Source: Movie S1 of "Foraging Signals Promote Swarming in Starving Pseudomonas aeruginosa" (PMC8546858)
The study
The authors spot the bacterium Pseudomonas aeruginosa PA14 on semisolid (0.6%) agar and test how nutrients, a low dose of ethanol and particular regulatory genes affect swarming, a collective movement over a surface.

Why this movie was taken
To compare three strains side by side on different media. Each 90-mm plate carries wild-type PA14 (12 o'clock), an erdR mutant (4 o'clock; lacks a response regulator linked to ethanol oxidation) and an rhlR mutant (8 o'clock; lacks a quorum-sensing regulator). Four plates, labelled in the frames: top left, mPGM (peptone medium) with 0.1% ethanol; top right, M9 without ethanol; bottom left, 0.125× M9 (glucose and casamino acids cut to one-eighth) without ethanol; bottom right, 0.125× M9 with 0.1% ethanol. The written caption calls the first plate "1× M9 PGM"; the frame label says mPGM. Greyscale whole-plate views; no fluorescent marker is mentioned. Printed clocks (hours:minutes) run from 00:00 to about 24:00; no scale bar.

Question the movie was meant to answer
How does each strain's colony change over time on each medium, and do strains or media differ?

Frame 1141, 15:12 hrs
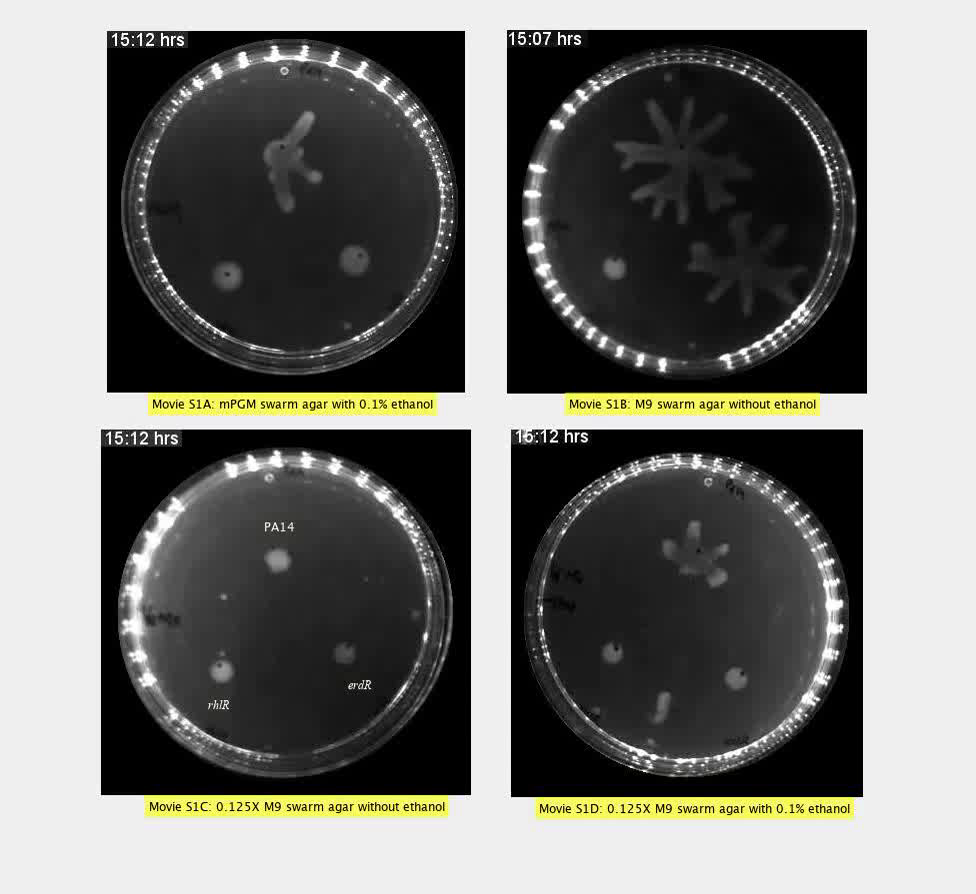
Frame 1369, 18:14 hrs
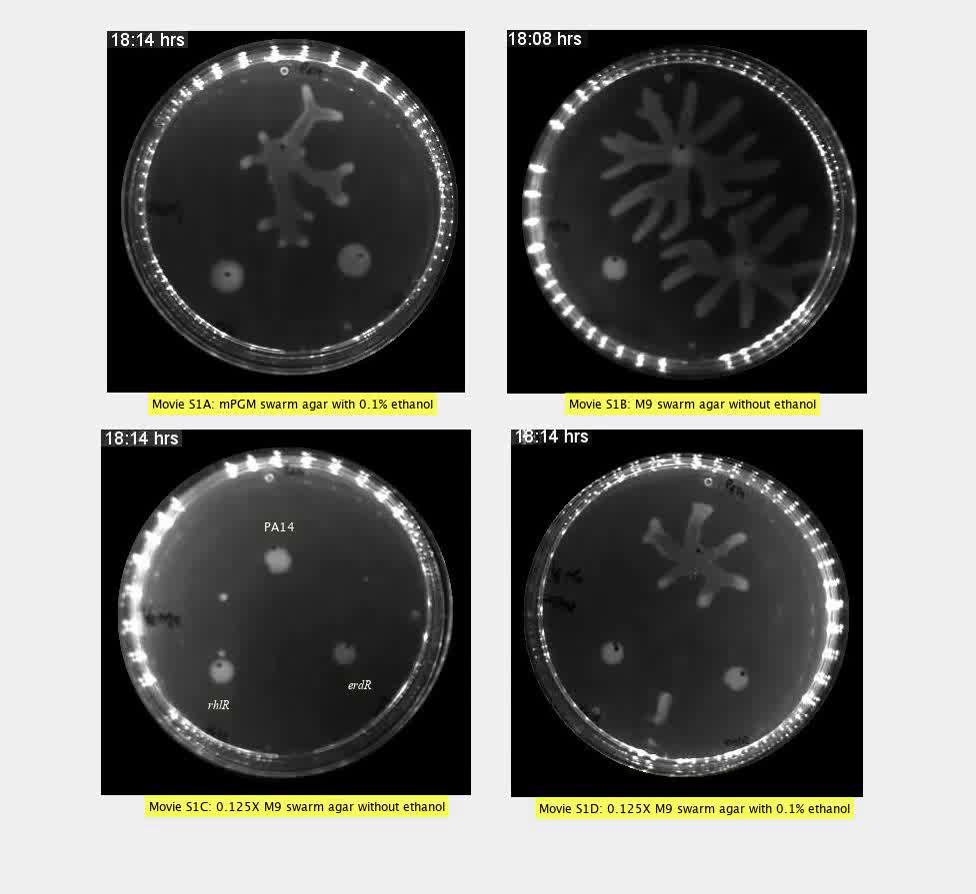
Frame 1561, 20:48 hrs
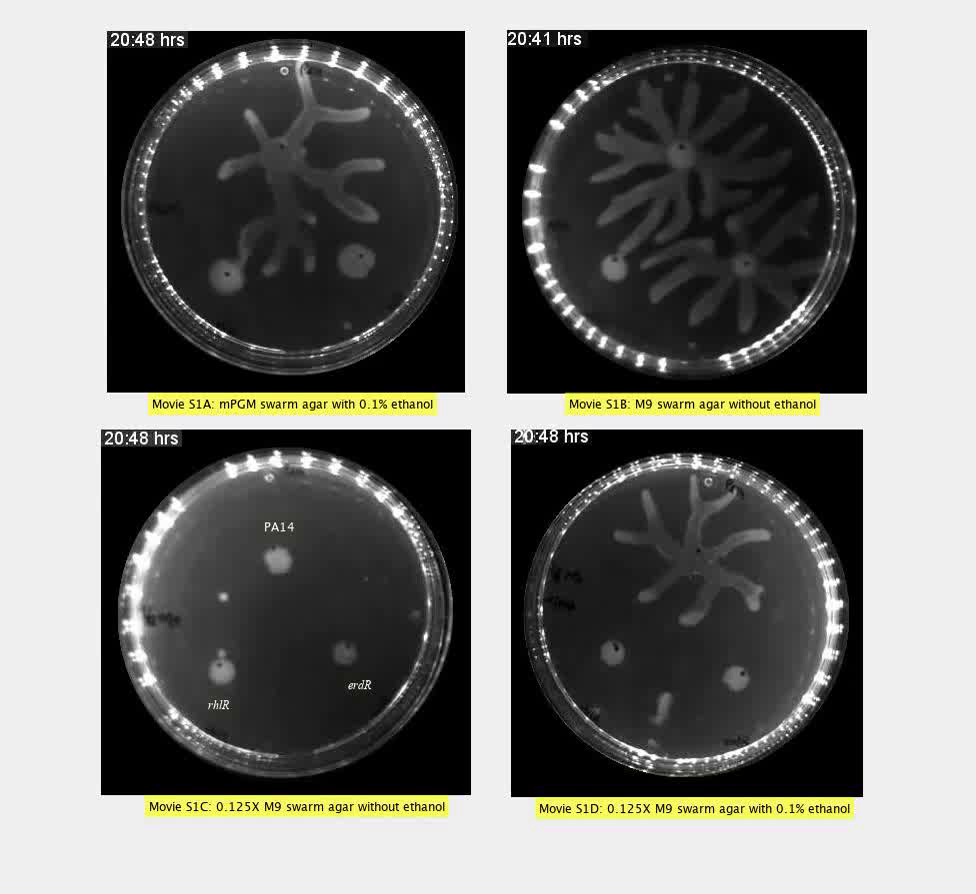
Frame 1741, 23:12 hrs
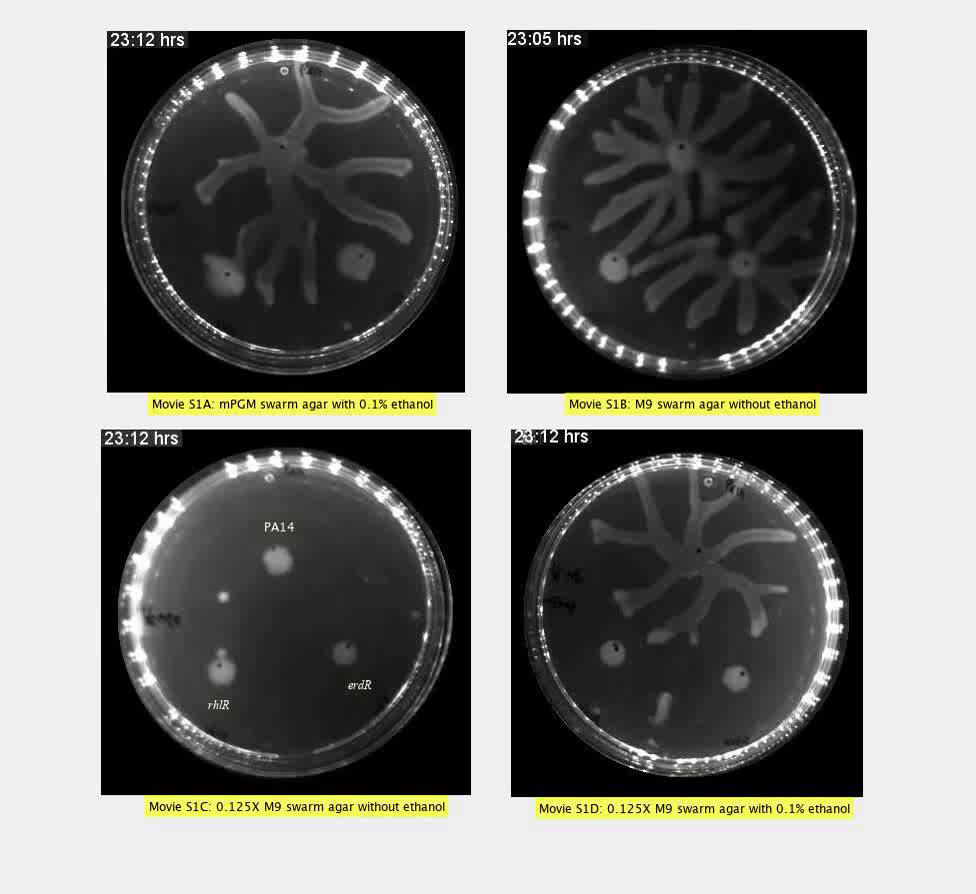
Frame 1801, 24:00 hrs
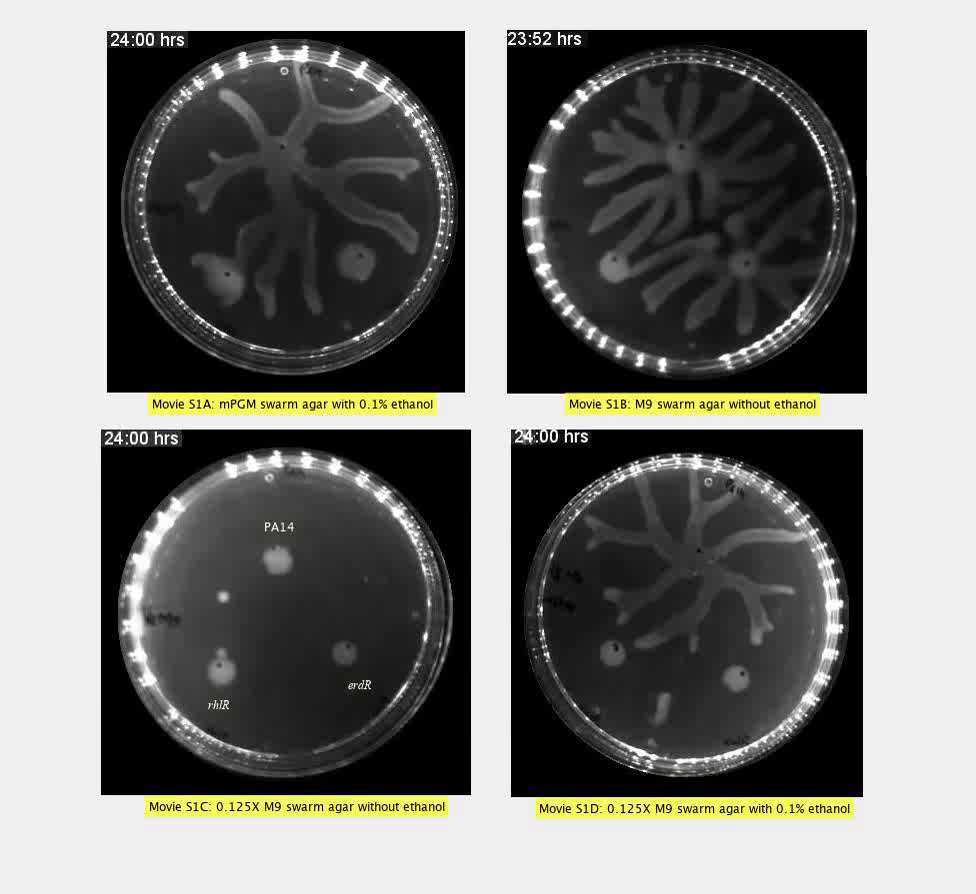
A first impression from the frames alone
A stationary rhlR colony deforms and sends out an arm only after a wild-type tendril joins it on mPGM, but stays a disc after contact on M9. Seen: rhlR is a smooth disc for about 20 h. A wild-type branch joins it by 20:48, the side next to the junction thins, the flanks swell, and by 24:00 an arm curves toward the plate edge. On full M9, rhlR stays round about three hours after a wild-type tip touches it. Known from other work: RhlR drives rhamnolipid production, so a wild-type neighbour could supply missing surfactant. Inference: wild-type surfactant and wet film mobilise rhlR cells, or wild-type cells cross the colony. The M9 contrast suggests contact must come from an active front, on a permissive medium or with ethanol.

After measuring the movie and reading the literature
Still mutant colony sprouts arms after swarm touches
In one of two colonies that a normal swarm touched, a non-swarming Pseudomonas mutant that had stayed round for 20 hours grew two arms after the touch; the film cannot show whether the arms hold mutant cells, normal cells or both.

What cannot be tested comes first: the strains are unmarked, so this film cannot say whose cells are in the arms, and the key contact was seen once. Of two rhlR colonies touched by a wild-type branch, one sprouted (peptone-ethanol) and one did not (M9). Two untouched rhlR colonies, on other media, stayed discs.

The rhlR mutant lacks a regulator needed for rhamnolipid surfactant and cannot swarm alone. On the peptone-ethanol plate its colony was a near-perfect disc until a wild-type branch joined it at about 20:39. The junction side dimmed, both flanks brightened, and nearly two hours later a narrow arm left the northwest flank and curved toward the plate edge. A second arm, not listed by the first reader, left the south-southeast flank. The outline's largest excursion rose from 1-1.5 px to 21 px. The timing and the position on both flanks favour contact as the trigger. Against that, outline roughness drifted slightly before contact, and the untouched erdR colony grew small bumps at a similar time.

My preferred reading, about 55%, is that a wild-type front passed through or around the colony and resumed swarming. The tendril dimmed while the disc brightened, the brightest flanks became arm bases, and the arm matched free wild-type tips in speed and brightness. Several measurements do not fit neatly. Total brightness rose by 18k while the tendril shaft stayed steady. Far-side sectors brightened as early as the flanks, so no travelling band was shown. The M9 disc also brightened near contact without sprouting.

Mobilisation of rhlR cells by borrowed surfactant, about 28%, remains open. Published imaging shows surfactant merging with rhlAB-mutant colonies before tendrils enter, and no clear deformation preceded contact here, but the surfactant film is not visible in this movie. The M9 contrast is real (no arm 3.4 h after contact) but confounded: its front was two to three times slower (rough), and medium, ethanol and colony brightness differ. Movie S2 has no encounters.

The passages and figures read in the paper do not report the event; Figs 1, 3, 6, 7 and S1-S6 were judged by caption only. The nearest known result is tendrils entering surfactant-deficient colonies. What is left as new is arms leaving one such colony. Searches covered titles and abstracts of open papers. Decisive test: two-colour strains with an rhlA-mutant or flagella-less neighbour.

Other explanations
(1) Wild-type surfactant or wet film mobilises rhlR cells, which make most of the arm: about 28%. FOR: rhlR lacks PrhlA reporter signal in the source; rhamnolipids let a non-swarming Burkholderia swarm; the disc thins at the junction and loses brightness as arms grow. AGAINST: published imaging shows surfactant reaching rhlAB-mutant colonies before tendrils, yet only sub-pixel drift preceded contact here. (2) Passive capillary or osmotic flow: about 10%. FOR: far side brightens 4-5 units within minutes. AGAINST: arms start 1.5-2 h later, narrow and steady. (3) Age or coincidence: about 6%. FOR: n=1; slight outline drift before contact; untouched erdR on the same plate grew small bumps before and around the same time. AGAINST: those bumps did not elongate; the arms sit on both flanks of the contact. (4) Compression or display artefact: about 1%. Blocks are visible, but 21 px of growth exceeds the 1-1.5 px baseline and erdR and background are flat.

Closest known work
Nearest: PMC10540625 (opened by passages): PA14 surfactant merges with rhlAB-mutant satellite colonies, then tendrils advance into the satellite boundary. Same: wild-type tendril enters a surfactant-deficient colony. Left as new: arms leaving such a colony, here rhlR and 20 h old, in one case. PMC2848674 (opened): premixed WT+rhlR P. aeruginosa PUPa3 swarms very poorly; same genotype pair, but mixed at the start. PMC9429929 (opened): Burkholderia swarms on PA14 rhamnolipids, flagella-less PA14 hitchhikes; same principle, other partners. PMC11523185 (opened): B. subtilis surfactin-minus cells spread with wild type; kin swarms merge. PMC10540860 (opened): review of the rhamnolipid layer. PMC10327653 (opened): tendrils and surfactant layer grow together.

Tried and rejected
Sequential travel of a bright band round the rim: sector half-rise times were noisy, far-side sectors (100-170 degrees) rose as early as or earlier than the flanks, and the script stopped on one sector. This does not support a band travelling round from the contact. Outline SD for erdR and D colonies is inflated by spotting holes and thresholds, so erdR was judged by eye. First free-tip tracking failed, redone. M9 as a clean negative: rejected, because medium, ethanol, colony brightness and front speed all differ; its rim brightening was gradual and began before contact. 0.125x M9+ethanol as a contact test: tendrils come close but do not clearly touch rhlR by 24 h. A small extra colony touching rhlR on 0.125x M9 gave no arm; its identity is unknown.

